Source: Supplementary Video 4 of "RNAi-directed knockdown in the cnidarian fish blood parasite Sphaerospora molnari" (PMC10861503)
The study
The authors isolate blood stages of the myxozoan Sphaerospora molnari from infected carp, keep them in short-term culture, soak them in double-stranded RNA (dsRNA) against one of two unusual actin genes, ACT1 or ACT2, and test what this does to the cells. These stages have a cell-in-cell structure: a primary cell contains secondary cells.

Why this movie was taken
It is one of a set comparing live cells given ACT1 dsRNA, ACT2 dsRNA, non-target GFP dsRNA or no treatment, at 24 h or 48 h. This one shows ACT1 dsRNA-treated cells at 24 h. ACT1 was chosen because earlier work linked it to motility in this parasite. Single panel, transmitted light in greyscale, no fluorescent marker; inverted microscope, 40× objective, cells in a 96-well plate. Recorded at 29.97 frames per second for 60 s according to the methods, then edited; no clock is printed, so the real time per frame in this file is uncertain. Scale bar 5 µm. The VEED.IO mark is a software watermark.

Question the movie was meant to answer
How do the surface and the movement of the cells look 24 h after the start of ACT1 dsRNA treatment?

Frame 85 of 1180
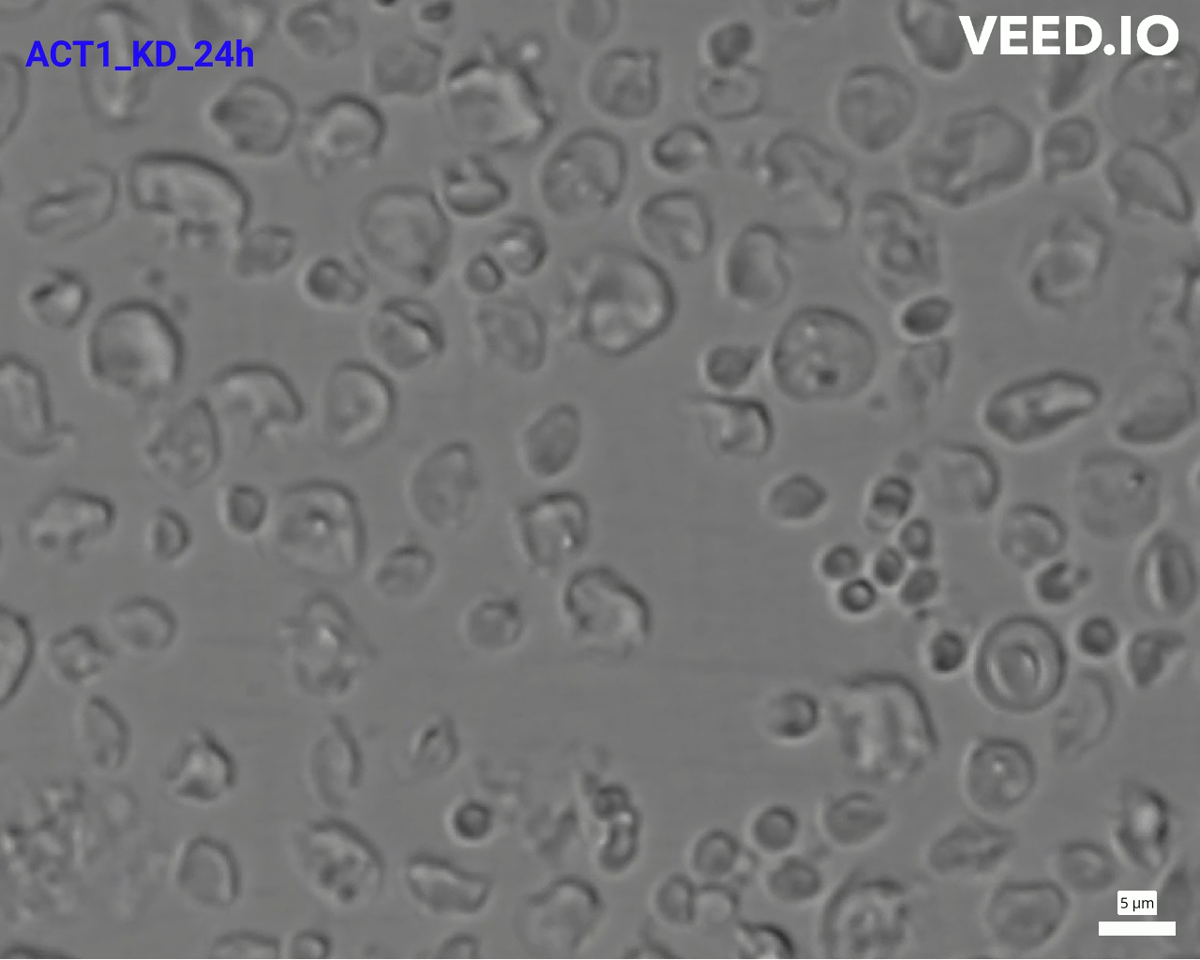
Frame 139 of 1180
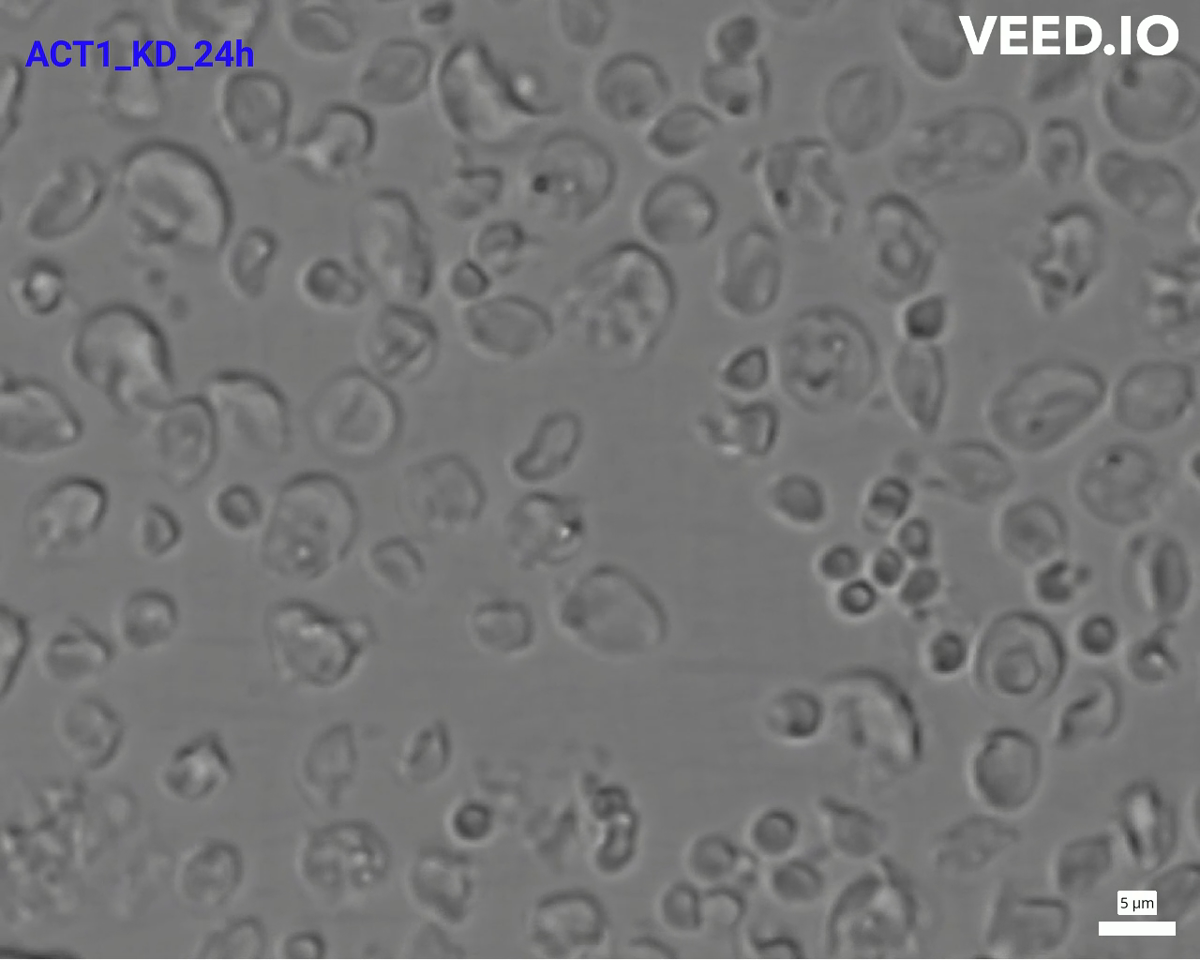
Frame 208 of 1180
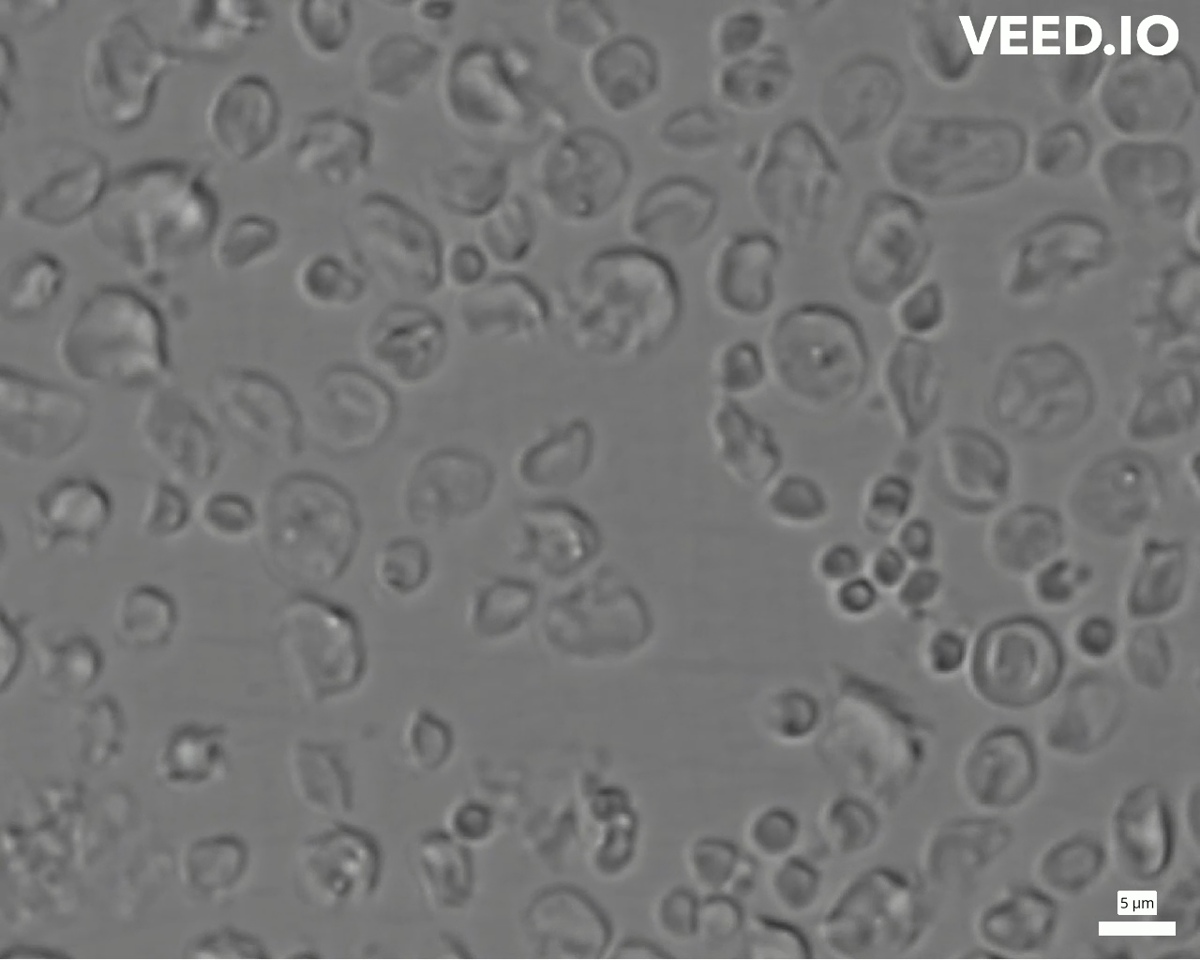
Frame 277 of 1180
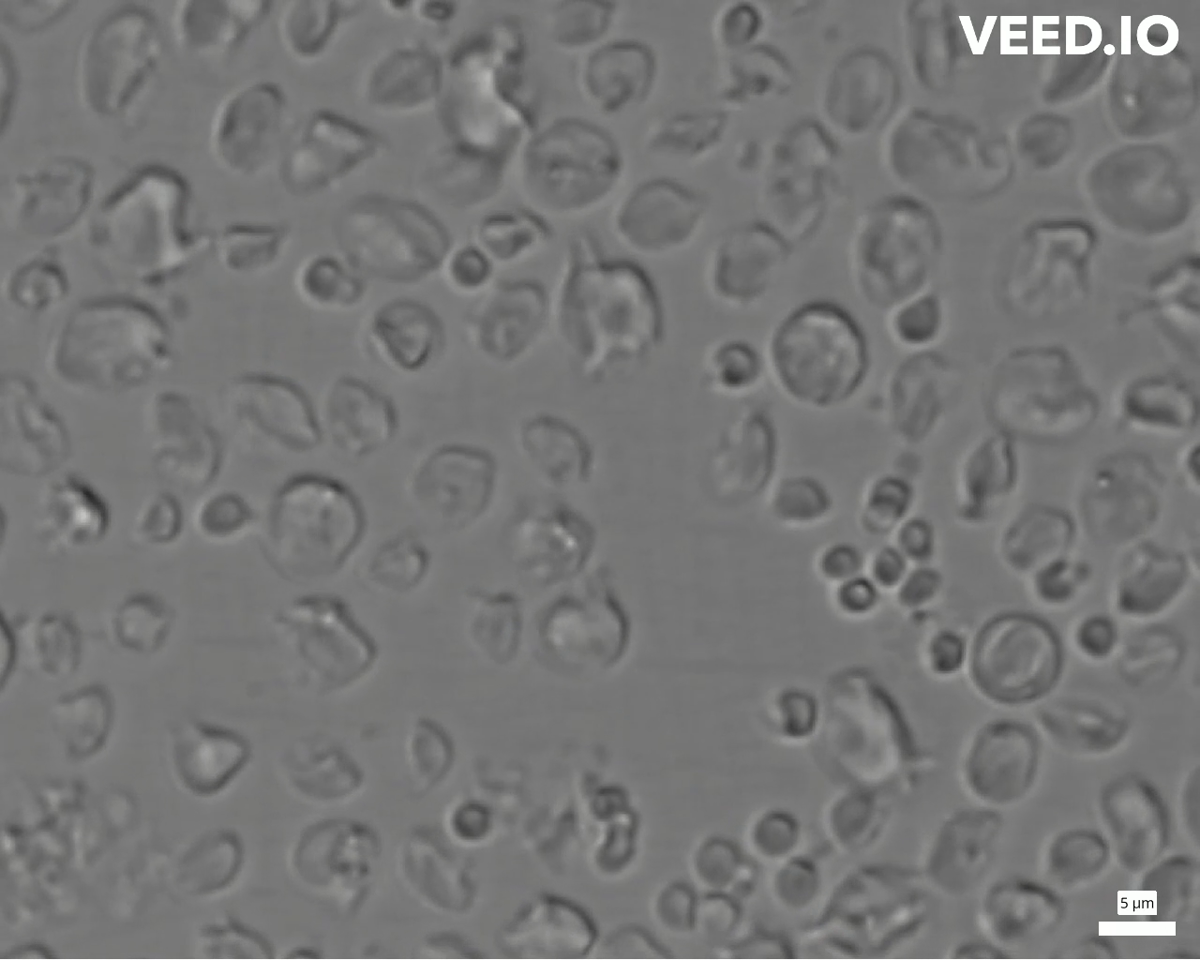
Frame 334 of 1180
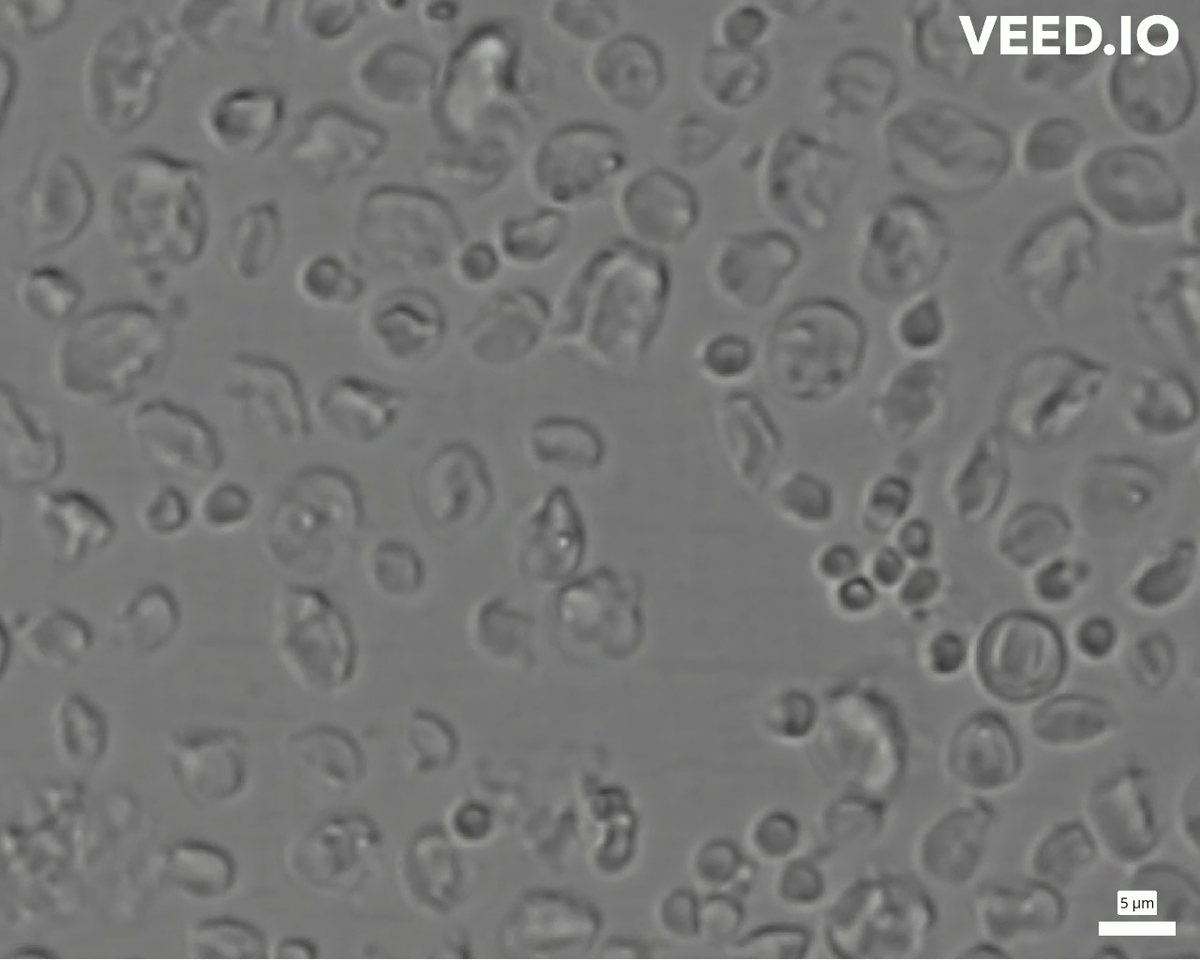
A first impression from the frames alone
Inner body seems to fold and crease under a mostly round outer outline. The sampled frames show the inner feature as a ring (236), a wavy band (334), a blocky shape (371), a curl with a dark spot (438), a pear or irregular form (472-506), a round body (541) and a creased, lobed form (589-607). The outer outline stays mostly round. A rigid disc turning inside could give ring and bar views, but not easily wavy, curled or lobed ones. The inference is that a secondary cell may be actively deforming inside its primary cell, or that the primary cell surface is deeply infolded. Earlier work put ACT1 antibody label on the primary cell's edge and folds, so independent movement of an inner cell might rely on other actins. The identity of the feature is unresolved.

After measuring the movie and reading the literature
A creasing shape inside a quiet round cell
In one small round fish-parasite cell, an inner outline keeps folding and changing shape while a fainter outer outline stays steadier, but the movie cannot tell whether this is a separate inner cell or a deep moving fold of the cell's own surface.

Sphaerospora molnari blood stages are cells within cells, and the outer (primary) cell tumbles by raising and reabsorbing surface folds. The first reader picked one small cell whose outline looked round while something inside seemed to crease. The labels and 3D images that would identify that something do not exist for this movie, and the one available test of independent movement came out against it: inner and outer contours correlate at 0.51.

The observation itself holds, for 1 of 1 named cell. Enlarged frames show the listed forms, and close spacing shows that they flow into one another, to the end of the movie. Kymographs show a faint, almost straight outer line and a wandering dark inner line. On the clearest arc the outer line varies by 2.3 px and the inner by 6.3 px, though both were found on only 59% of rays and the search windows partly force that contrast. Brightness change is concentrated inside this cell; the one ordinary neighbour measured varies evenly to its edge. Splicing and a simple halo do not explain it, and a simple rigid disc cannot give hooks and spirals.

What the lines are is unsettled. The source paper shows ridges and hollows across rounded cells and a Y-shaped actin-labelled fold. A deeply cupped primary cell seen face-on could give a steady margin with a moving inner lip, and in some frames the dark line merges with the outer line. I put this ordinary reading first, at about 50%, although frames with a gap on most sides count against it.

A secondary cell deforming inside its primary is about 25%. Doublets are the commonest stage, but secondary cells hold about a third of the actin density, and squeezing by the primary would look the same. A parasite inside a host phagocyte or dying shell is about 17%.

There was no clear repeat in 5 of 5 other movies opened, searched by eye; two were not opened, and the automated search failed. A match in the untreated culture was a halo. A second round cell in the same movie has a moving inner body but lacks the quiet rim in the radial profile. One cell says nothing about ACT1 treatment.

The nearest paper, PMC5159882, already describes the folding. What remains is one unexplained example, not mentioned in the passages and figures read.

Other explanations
(1) Secondary cell deforming inside its primary, about 25% (lowered because r=0.51 counts against independent movement). FOR: an average of 74% of stages in whole blood are doublets; two contours persist all movie. AGAINST: secondary cells carry less actin (5.2 v 15.3 gold particles per um2) and rarely show bundles; 0 of 5 other movies repeat it; the primary would have to be quiet, the reverse of the norm. Even if it is a secondary cell, passive squeezing by the primary would look the same.
(2) A motile parasite inside a host phagocyte or a dying primary cell's shell, about 17%. FOR: quiet thin envelope; lysed primaries releasing secondaries and rare engulfment are reported. AGAINST: no host nucleus or granules visible in the rim; no marker.
(3) Rigid inner body turning, about 4%. Hook, spiral, pear and Y-crease in smooth succession do not fit a simple disc. A complex rigid 3D shape was not modelled.
(4) Optical halo or editing artefact, about 4%. A halo follows its contour at a fixed distance, as in the untreated look-alike; here the gap varies. No splice seen.
(5) Caused by ACT1 dsRNA: untestable with one cell.

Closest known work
Nearest: PMC5159882 (opened, passages): membrane fold induced tumbling by a very plastic primary cell, low actin in secondary cells, lysed primaries releasing secondaries, rare engulfment. Same: organism and rapid folds. What is left as new: one example of a shape-changing inner contour under a steadier, faint outer outline, not described in the passages read. PMC8833907 (opened, passages): most blood stages are doublets and motile cells are scored as parasites; no inner-cell motion in the passages read. PMC10861503 (opened, passages): the source. PMC3292617 and PMC6843538 (motility of other myxozoans): search results only, not opened.

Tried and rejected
A single-frame circle fit locked onto the inner line and was discarded. A threshold mask of the inner body (solidity median 0.66) still contained rim pixels and is not used as proof. Automated detection of round cells across movies returned no output. A small cell in the untreated 24 h movie looked similar, but its bright halo follows its own moving contour with no separate steady rim, so it was rejected as a repeat. The second round cell in the main movie failed the radial-profile test. A rigid 3D model was not fitted.

